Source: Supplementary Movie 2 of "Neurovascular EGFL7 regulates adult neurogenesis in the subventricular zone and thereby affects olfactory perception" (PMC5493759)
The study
The authors add or remove EGFL7, a protein made by blood vessels and neural stem cells, and examine stem cells of the adult mouse subventricular zone (SVZ), in the brain and in culture.

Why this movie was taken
To follow single cells and their progeny in a primary culture of SVZ neural stem/progenitor cells from EGFL7-/- (knockout) mice, grown without added growth factors. A companion movie shows wild-type cells. It is one greyscale phase contrast/bright-field panel (20x objective) with no fluorescent marker; cell identity was checked afterwards by immunostaining, which is not described as part of the movie. A red arrow is drawn in the first frame; its meaning is not stated, but it probably marks the followed cell. Images were acquired every 5 min for 5–7 days; the file has 212 frames, so the interval between movie frames is unclear. No clock or scale bar is visible in the frames supplied.

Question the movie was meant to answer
How do the followed EGFL7-/- cell and its descendants behave over time in division, shape and movement?

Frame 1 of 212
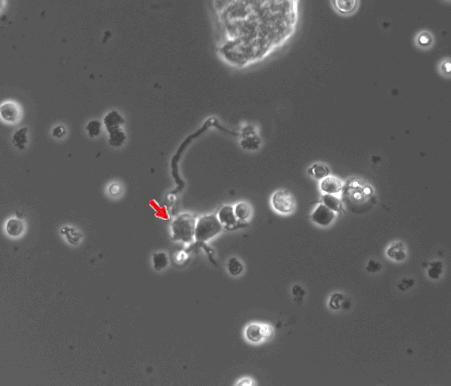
The adult mouse SVZ holds slowly cycling, astrocyte-like neural stem cells. In the brain, these give rise to fast-dividing transit-amplifying progenitors and then to migrating neuroblasts. Blood vessels and the stem cells themselves secrete signals that help decide whether a stem cell rests or divides, and EGFL7 is one of them; in other work it modulates Notch signalling, which helps keep stem cells quiescent. Here the cells lack EGFL7 and receive no added growth factors, so any divisions depend largely on the cells' own program and on signals from their neighbours. Following one cell can show whether and how often its lineage divides, and whether its progeny spread, stay together or disperse.

The culture is still sparse and looks recently dissociated. Many cells remain round and refractile, so they are probably weakly attached, while shrunken, granular bodies are probably dying cells or debris. The arrow appears to mark the large, darker cell at the end of a row of about four touching cells. It and its larger neighbour have broad, flattened bodies, which suggests adhesion, and short processes extend beneath them. The long, bent strand above is of uncertain origin, possibly a cell process or tissue fragment. Contact alone does not make these cells sisters, and phase contrast cannot tell stem cell from progenitor. No division is evident yet.

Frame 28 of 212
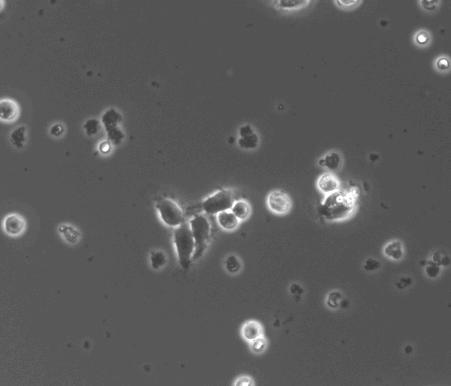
The lineage has begun to divide: the marked EGFL7-/- cell and its larger neighbour have each produced two daughters. Both cells first flattened and extended processes, forming a V with their tips together, so they had gained a firm grip on the substrate. The neighbour divided first, leaving two bright, rounded daughters in its place while the marked cell was still spread (frame 11). In the next frame the marked cell had pulled in its processes and become a single sphere, as cells do at mitosis, and one frame later four dark bodies lay where two had been. They soon became spindle-shaped, with one daughter along each arm of its mother. The two small round neighbours are still present, so they do not account for the extra cells.

Divisions only one or two frames apart suggest that the two mothers were sisters or shared a cell-cycle state, but neither is proven. Both were evidently already competent to cycle without added growth factors; whether losing EGFL7 contributed needs the wild-type comparison. The daughters spread outward, then shortened while staying close together, so they remodel their adhesions and shape but have not dispersed. The long strand noted earlier disappeared quickly, so it was probably loose debris rather than a process of these cells.

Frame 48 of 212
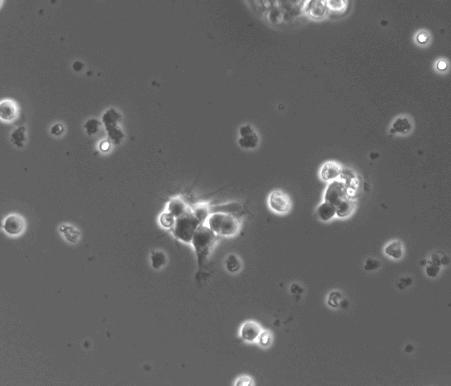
The EGFL7-/- progeny are pulling together into a compact clone instead of dispersing, and at least one has divided again. The spindle-shaped daughters first lined up side by side. One of the neighbour's-side daughters then swelled into a large, bright-edged, round cell (frame 33) and was replaced in the next frame by two darker bodies, taking the count from four daughters to five, besides the two small round neighbours. The cells then shortened and piled against one another, so cell-cell adhesion, perhaps through cadherins, probably now outweighs their grip on the substrate. By the end overlap prevents a firm count.

The clone is still motile at its edges. One branched process reached outward early and was later lost, while a cell on the opposite side has now extended a long process with a splayed, growth-cone-like tip. This probably tests the substrate, but its cell body stays attached, and shape alone does not make it a neuroblast.

In the neighbouring clone, two or three dark cells now lie where there were two, beside a collapsed cell full of bright inclusions. A division there is possible, so proliferation may not be confined to the marked lineage. Many isolated round cells remain unchanged, so only some cells here are active.

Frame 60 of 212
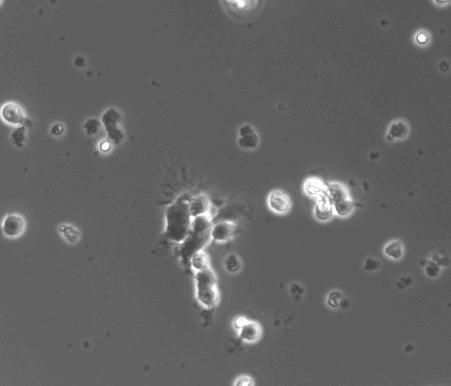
The EGFL7-/- clone is opening out again: cells leave the compact pile along the route the leading process first probed, so the clustering noted earlier was transient. The process's splayed tip broadened before two elongated extensions pushed out side by side. Cell bodies then followed, and now a short file of about three cells, one small and round, trails from the main group behind a fine leading tip. Actin-driven protrusion and new adhesions probably pull the front forward, while cell-cell contacts keep the file joined. Neuroblasts migrate in chains in the brain, but this arrangement alone does not identify these cells.

I see no convincing division. On the side facing the neighbouring clone, two cells briefly overlapped into one large two-lobed body and then lay apart again, so that apparent doubling was rearrangement. Overlap still prevents a firm count.

Fine spikes fringe the opposite edge, either exploratory filopodia or retraction fibres. The neighbouring clone keeps reshuffling but stays rounded and compact, so spreading is not uniform in this culture.

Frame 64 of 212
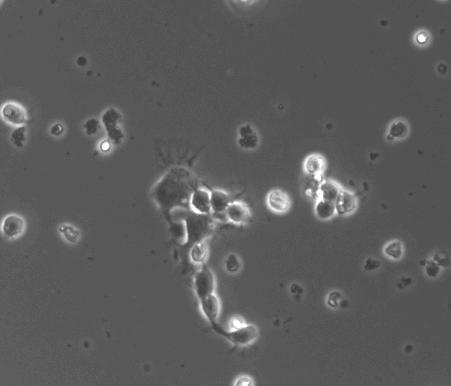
The EGFL7-/- clone is spreading by two different modes. On one side, a large cell has flattened into a broad, thin sheet, probably by actin-driven lamellipodial spreading on firm adhesions, and long fine spikes still fringe its outer edge. On the other side, smaller, plumper cells keep changing places. One moved out toward the lone round cell on a thin tether, but the group had drawn together again by the next frame and now forms a short row of three, so cell-cell contacts or tension probably limit escape.

The file's leading process quickly reached the round cell ahead and its bright companion, and has stayed in contact. That cell has since become more elongated and darker, suggesting firmer attachment. It was already there, so it need not belong to the clone. The file's two front cells are now distinct, but I see no clear division.

In the neighbouring clone, the collapsed cell with bright inclusions is pushed about as its neighbours rearrange. One cell there already carried such inclusions at the start and collapsed early, so this is probably the same long-dying cell rather than a new death.

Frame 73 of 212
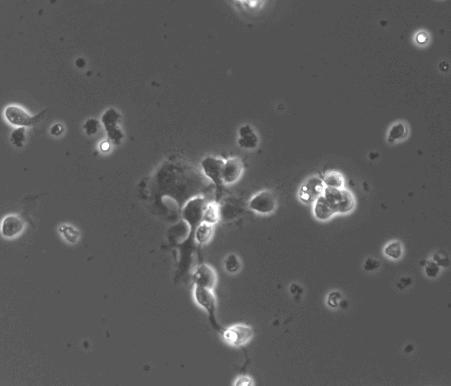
The clone and a neighbouring cell have swapped places. The short row of EGFL7-/- cells pushed out until it touched the lone round cell, which was then drawn back into the main group, most likely pulled through new cell-cell contacts. One clone cell meanwhile slid outward and now sits near the vacated spot, teardrop-shaped, with its trailing side still linked to the group. A second row cell moved back beside a sister-like partner next to the flat cell. These pairings come from rearrangement, so I see no convincing division, and the cluster no longer contains only lineage members.

The flat cell has thinned further and lost most of its spikes, consistent with continued spreading. The file is now joined to the main group by little more than a thin strand. Its front cell sent a process to the next round cell, then shortened and brightened, probably loosening its grip.

Two distant, previously round cells have begun extending processes, so some isolated cells were slow to activate rather than inert.

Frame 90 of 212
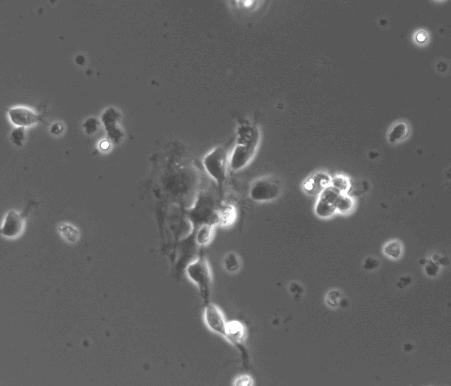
The EGFL7-/- progeny are moving back and forth rather than dispersing steadily, so motility is high but net escape is small. The teardrop cell crawled almost to the neighbouring clone, stretching thin tethers to its companions, then returned nearly to its starting place. Adhesive tethers may have pulled it back, or it may simply have reversed polarity.

In the file, one cell made two round trips. It jumped along the connecting process to the front cell within a single frame, stayed a few frames, then came back to lie beside its partner, from where the pair sent parallel processes forward. After repeating this it has jumped forward a third time, leaving the file strung out. Cells probably use one another as substrate, much as neuroblasts do in chains, though exact identities are lost at the contacts.

One of the paired upper cells has elongated over or beside a dark, inert clump; engulfment cannot be judged. The flat cell keeps its broad, thin sheet. A bright, round cell in the main group, probably the one drawn in from outside, has become irregular without yielding two daughters, so degeneration or loosened adhesion seems likelier than mitosis. I see no clear division.

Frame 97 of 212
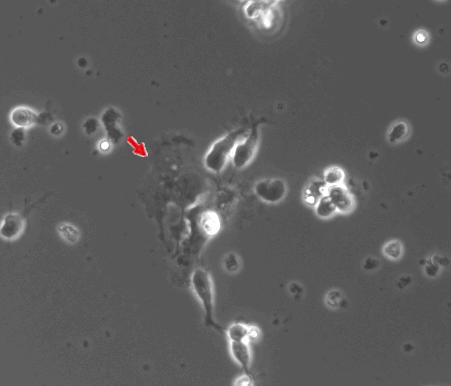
The EGFL7-/- clone keeps changing shape and contacts, and one of its cells has now brightened and rounded. The redrawn arrow points to the large flat cell, perhaps to single it out for later behaviour; it stays thin, with a shifting, ragged margin typical of lamellipodial activity.

Beside it, the bright cell I suspected of degenerating instead flattened and put out a fringe of fine spikes, so loosened adhesion now fits better. Its oval neighbour then quickly became large, round and very bright. That could be mitotic rounding, detachment, or the oval cell lying over a paler ringed body that was beside it just before; no daughters are visible yet. The teardrop cell now looks two-lobed, but its outline has been fluctuating, so division is unproven.

The upper pair lies side by side with leading tips converging. The dark clump shifted from their front to their rear and onto the newly flattened cell, so surface transport is likelier than engulfment.

In the file, the front two cells changed places or alignment, and the cell behind them stretched a long process to stay in touch. The small bright bead riding on the round front cell has been its companion throughout, so it is probably attached dead material rather than a fresh bleb.

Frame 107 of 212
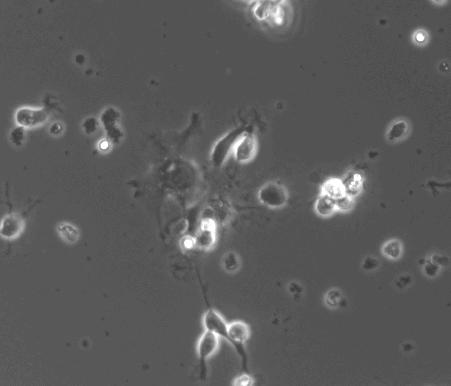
The EGFL7-/- lineage has very probably divided again, this time in the upper pair. One of the paired cells quickly lost its elongated shape and became a bright, perfectly round sphere (frame 103), as expected of a cell in mitosis. In the next frame a dark body lay near its place with an elongated body just below it. The first rejoined its partner, while the second seems to have moved onto the main group, so small mobile cells here can still cycle.

The cell that had brightened earlier dimmed to a round cell beside a paler ringed body. Two bodies already overlapped there before it brightened, so this is weak evidence for a division. A bright, irregular body and a dark crescent-shaped cell now lie together at that spot, probably a degenerating cell with the new arrival pressed against it.

The bright bead left the file's front cell and within one frame lay at the base of the main group, so it is probably dead material passed from cell to cell. The teardrop cell's two lobes merged back into one rounded outline, so that shape was not a division.

In the file, the lagging cell abruptly caught up with the front pair, still trailing a long, thin process to the main group. Leading protrusion followed by rear contraction would explain this jump. Three cells now crowd and change places there, with no added cell. The flat cell stays thinly spread but has grown a short, branched process.

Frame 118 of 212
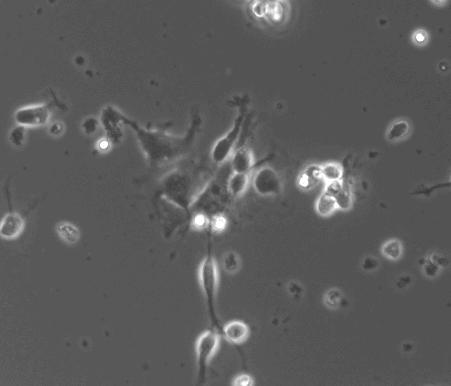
The large, flat EGFL7-/- cell has divided, so its spread, astrocyte-like shape did not mean it had left the cell cycle. It had stayed flat without any visible division for about 50 frames, roughly 30 to 40 h if the movie spans 5-7 days, so this looks like re-entry after a long pause. Its thin sheet first drew in to a compact, bright-edged polygon, consistent with partial mitotic rounding. By the next view two flat cells, each marked by an arrow, occupied its place. They quickly respread: one reaches branched processes to the dark clump, while the other stays against the main group. Incomplete rounding suggests that strong adhesions persisted through mitosis. In other work, live-imaged SVZ stem cells also enlarge before they divide [PMC4779908].

Beside the group, the bright, irregular body shrank to a second bright sphere next to the bead, suggesting death. The dark cell pressed against it slipped free as an oval cell and shuttled to and from the upper pair; it is most simply the daughter that pair had just shed.

In the file, the cell that had caught up reversed, its body sliding rapidly back along its long process toward the group. That process therefore served as a track for return, not merely a tail. The neighbouring clone has loosened, but overlap prevents a reliable count.

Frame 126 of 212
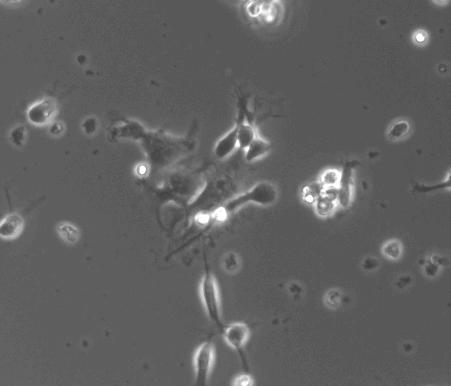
The EGFL7-/- clone is sorting into flat, anchored cells and smaller, mobile ones, with no clear division in this interval. The two oval cells shuttled first: one briefly pressed against the large teardrop cell, then returned. Both then climbed beside the elongated upper cell, one ahead of the other, and now form a trio with processes converging at one end. Shared contacts or a common adhesive track could guide them.

The teardrop cell, rounded for most of the interval, abruptly polarised and sent a thick process back across the group. A thinner extension appears to continue beyond the bright spheres, although overlap leaves its ownership uncertain. Such rapid outgrowth probably needs microtubule support as well as actin protrusion.

The two flat daughters remain spread. One shortened its process as the dark clump moved toward it, suggesting contractile traction on attached debris. The paired bright spheres have not respread, supporting death. The file barely advances, while a cell in the neighbouring clone elongates along its edge.

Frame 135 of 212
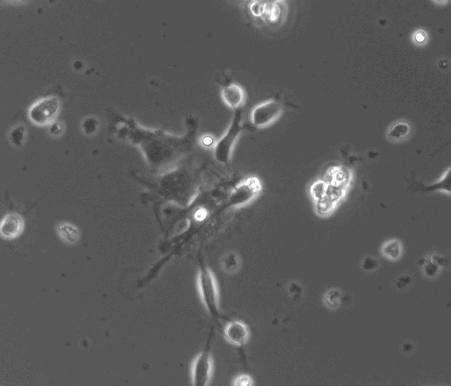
The small, mobile EGFL7-/- cells are using their anchored neighbour as a track, while the flat daughters hold their ground. The trio opened when one oval cell climbed to the tip of the elongated cell's process and the other moved off to its side. One then slid back alongside that cell before the two parted again. The elongated cell stayed put and still touches both, so transient adhesions probably let them shuttle without escaping. I see no division.

The teardrop cell has drawn its body back toward the main group. One bright sphere, meanwhile, passed from its process over its body to the opposite end. Rearward surface flow or crawling beneath attached debris would explain this, and the sphere's failure to respread still fits death. Another sphere crossed the flat cell to the elongated one.

The process beyond the group lengthened and gained a splayed, exploratory tip; its owner remains uncertain. The neighbouring clone's elongated edge cell quickly retracted, making that clone compact again, while the file barely advanced.

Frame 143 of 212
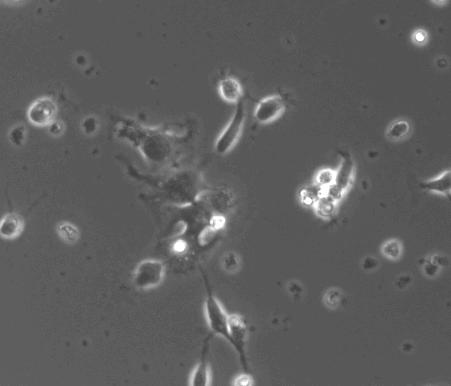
The mobile teardrop EGFL7-/- cell has crossed the clone by hauling its body along its own leading process, which settles the ownership I left open. The process first lengthened beyond the group while the body stayed put; the body then slid rapidly along it, and a compact cell with short spikes now sits near the former tip. Slow probing followed by a fast jump resembles the saltatory migration of neuroblasts, probably driven by microtubule pulling and actomyosin contraction at the rear, but it does not prove identity. The bright material capping its rear was left on the main group, consistent with attached debris. Its departure exposes a thin, granular, spread area, so it had probably been crawling over flat neighbours.

In the file, the round cell moved back beside the spindle cell, its process still reaching forward. One oval cell of the trio elongated against its neighbour, then separated and rounded again. The neighbouring clone re-extended a dark edge cell. I see no clear division.

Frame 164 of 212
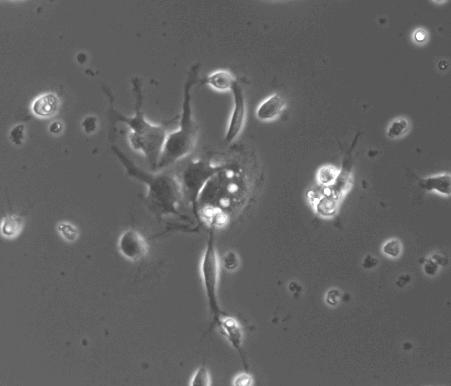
Both flat EGFL7-/- daughters have divided again, only about four frames apart, so this branch keeps cycling on a similar schedule without added growth factors. They did so about 32 and 36 frames after their own birth, roughly 18-29 h if the movie spans 5-7 days, much sooner than their mother's long flat phase. The upper one contracted its sheet and in the next frame was two adjoining cells, each soon with its own process. The lower one drew in to a bright-edged disc and then became two dark bodies split by a bright boundary. Rounding was again partial, so the dividing cells kept their hold on the substrate.

The thin granular area beside them now looks like a separate, broad, flattened cell. Pale vacuoles in it swelled and vanished repeatedly, with one large vacuole and several small ones alternating from frame to frame, before it settled with a row of small bright ones. Macropinocytosis, engulfed debris or stress-related vacuolation could explain this; the two bright spheres still sit at its edge, so their uptake is unproven.

One new flat cell's long process met an oval cell, which stretched toward it, linking the flat group to the elongated cell. In the file, the spindle cell's body waited, then slid rapidly along its process toward the group, repeating the earlier return. The teardrop cell sent out processes and re-rounded, staying near the clone.

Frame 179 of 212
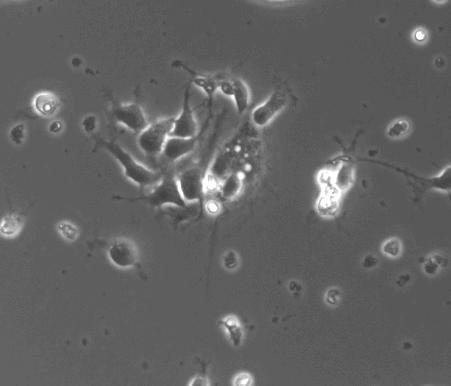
The flat EGFL7-/- branch keeps multiplying: three of its four cells have divided in sequence, giving about seven close-packed cells. The upper cell with branched processes went first, yielding two rounded daughters that darkened and respread within a frame. Its neighbour rounded next and left two bright, nearly spherical daughters, which flattened as quickly, so full rounding now occurs in this branch. Finally one lower cell drew in its processes and two bodies replaced it. These cells divided about 23-27 frames after their own birth, sooner than the 32-36 frames of the previous generation. The fourth shows no clear division yet. Such quickening, repeated cycling resembles transit-amplifying behaviour, but does not establish identity.

The returning spindle cell slid up its process to the bright spheres and apparently joined or climbed over the vacuolated cell. Its trailing process thinned and lost contact with the round cell, breaking the file. Its body can still be made out as a dark oval among ringed, bright bodies there.

One upper oval cell put out branched processes beside a flat cell's long process. In the neighbouring clone, cells became bright and compact, suggesting loosened adhesion or degeneration, after an outside cell's long process reached them.

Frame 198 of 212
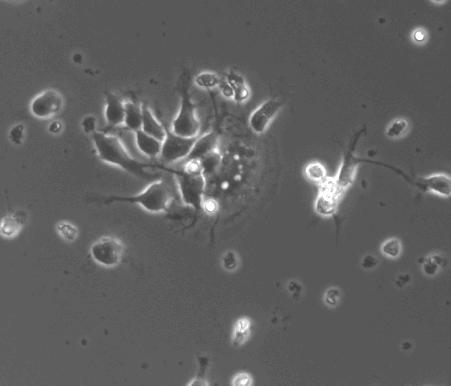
The flat EGFL7-/- branch is still cycling, and the one cell of its four that had lagged has now divided too. Early in the interval it drew up into a broad, bright-edged body (frame 180) and in the next frame two cells lay in its place, one of them wedge-shaped and reaching along the vacuolated cell. It divided about 31 frames after birth, so all four sisters and cousins cycled within about a dozen frames of one another. The dark body of the spindle cell was still visible separately inside the vacuolated area, so the wedge-shaped cell is a daughter and not that cell reappearing.

Late in the interval two adjoining upper cells divided about five frames apart, leaving four narrow daughters side by side. The daughters stay attached, so growth is packing this branch into a tight sheet. Lower down, one flat cell drew away from the sheet behind a long outward process, while the elongated cell above it sent a process inward across its neighbours. The vacuolated cell's thin margin is now distinct, and its bright vesicles keep rearranging within it.

The mobile cells fare less well. One upper oval cell lost its branched processes, and its crescent-shaped companion became lobed and fragmented, suggesting apoptosis. In the neighbouring clone, a bright round cell moved aside while another elongated, so not all were degenerating.

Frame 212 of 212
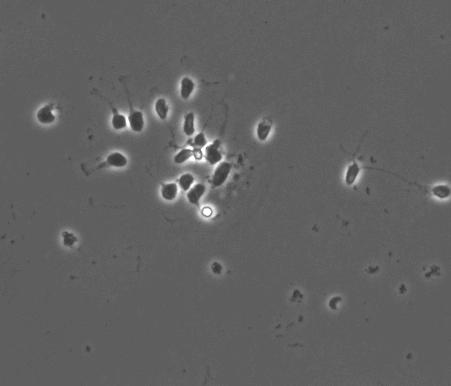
The EGFL7-/- sheet kept proliferating almost to the end. At least four more cells divided within about ten frames, each passing through bright rounding. The elongated cell on the outer flank went first, leaving two spherical daughters. The lower cell that had moved outward rounded up and was two in the next frame, so its departure was not an exit from the cycle. The upper cell with the long process also gave two bright daughters, one staying out beside the oval cell. A cell beside the vacuolated one divided last, only four frames before the end. All had been born about 24-28 frames earlier, so cycling shows no sign of stopping. The daughters re-extended processes within a frame or two. Late on, the teardrop cell, round and isolated outside the sheet, abruptly became ragged and granular, suggesting death.

The abrupt final change probably reflects fixation and washing for the later immunostaining, not behaviour. All at once, surviving cells look shrunken with thread-like processes, and the vacuolated sheet is largely reduced to granular traces. Most bright, round cells have gone, including those of the neighbouring clone, consistent with weak attachment. About 14 cells remain in and beside the group, close to the number the flat branch's divisions would give, although a few other cells may be among them. Its clustered progeny show repeated division with limited dispersal; attributing that to EGFL7 loss requires the wild-type comparison.

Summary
SVZ stem cells normally generate fast-dividing progenitors and then migrating neuroblasts, under signals that include EGFL7. Here, EGFL7-/- cells without added growth factors adhered, divided and remodelled their contacts. Times are frame numbers, because the interval is uncertain; if the movie spans all 5–7 days, one frame is roughly 34–48 min.

The marked cell and its neighbour divided at 11–13, and one daughter divided again at 33–34. The progeny compacted by 48, then reopened by 60–64 into a spread cell, small mobile cells and a file. Between 64 and 143 the mobile cells shuttled along processes and neighbours, and one of them very probably divided at 103–104. The flat cell, undivided for about 50 frames, divided at 113–114. Its daughters divided at 146 and 150, all four granddaughters between 169 and 181, and at least six of their eight progeny between 193 and 208, producing a packed group. Several mobile cells seemed to degenerate. The abrupt final change, with shrunken cells and many round cells lost, probably reflects fixation and washing.

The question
The movie answers much of it. The followed cell divided early, and its clone continued through repeated divisions, most clearly four successive rounds in the flat branch. The flat cell waited at least 50 frames, its daughters 32–36, and later generations about 23–31 (roughly 13–25 h if the movie spans 5–7 days). Shape was plastic: cells became spindle-shaped, compact or flat, and flat cells still divided. Movement was vigorous but often reversed, so dispersal was limited (64–143). About 14 cells remained in and beside the group at 212, close to the tally of flat-branch divisions. Overlap, mixing with an outside cell (64–73) and two early mothers prevent an exact pedigree, so the flat branch cannot be assigned to the marked cell with certainty.

In the companion wild-type movie, cells also multiplied, but they ended as scattered small groups, some linked by long processes, around a broad thin sheet. I saw that sheet neither draw in nor divide in the late frames I sampled. This fits a role for EGFL7 in keeping flat cells from re-entering the cycle, but one clone of each kind is not proof. Cell identity needs the immunostaining.

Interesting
First, a flat, apparently resting EGFL7-/- cell returned to the cycle, and its descendants then cycled faster and nearly in step. In other work, slow astroglia-like stem cells give faster-dividing ones and then transit-amplifying cells, which divide up to about five times before making neuroblasts [PMC4779908]. The four rounds seen here resemble that sequence, although all cells stayed in a sheet and their identity is unknown. I am fairly sure of the timing, less of the interpretation. FUCCI tracking of many flat cells in knockout, wild-type and EGFL7-rescued cultures would test it.

Second, file cells slid back along their own processes toward the group (115–118, 157–169), one also made repeated round trips to the front (73–90), and the teardrop cell jumped outward similarly (139–141). Processes may serve as reversible tracks, with contacts biasing return. I am fairly sure of the movement. Centrosome and myosin imaging, plus microtubule, myosin II or cadherin inhibition, would test the mechanism.

Third, a broad flat cell became vacuolated beside bright, probably dead spheres (143–198), its vacuoles swelling and vanishing within single frames. It may clear dying neighbours, but stress or macropinocytosis is equally possible; my confidence in clearance is low. pH-sensitive labelling of dead cells and lysosomal dyes would distinguish these.

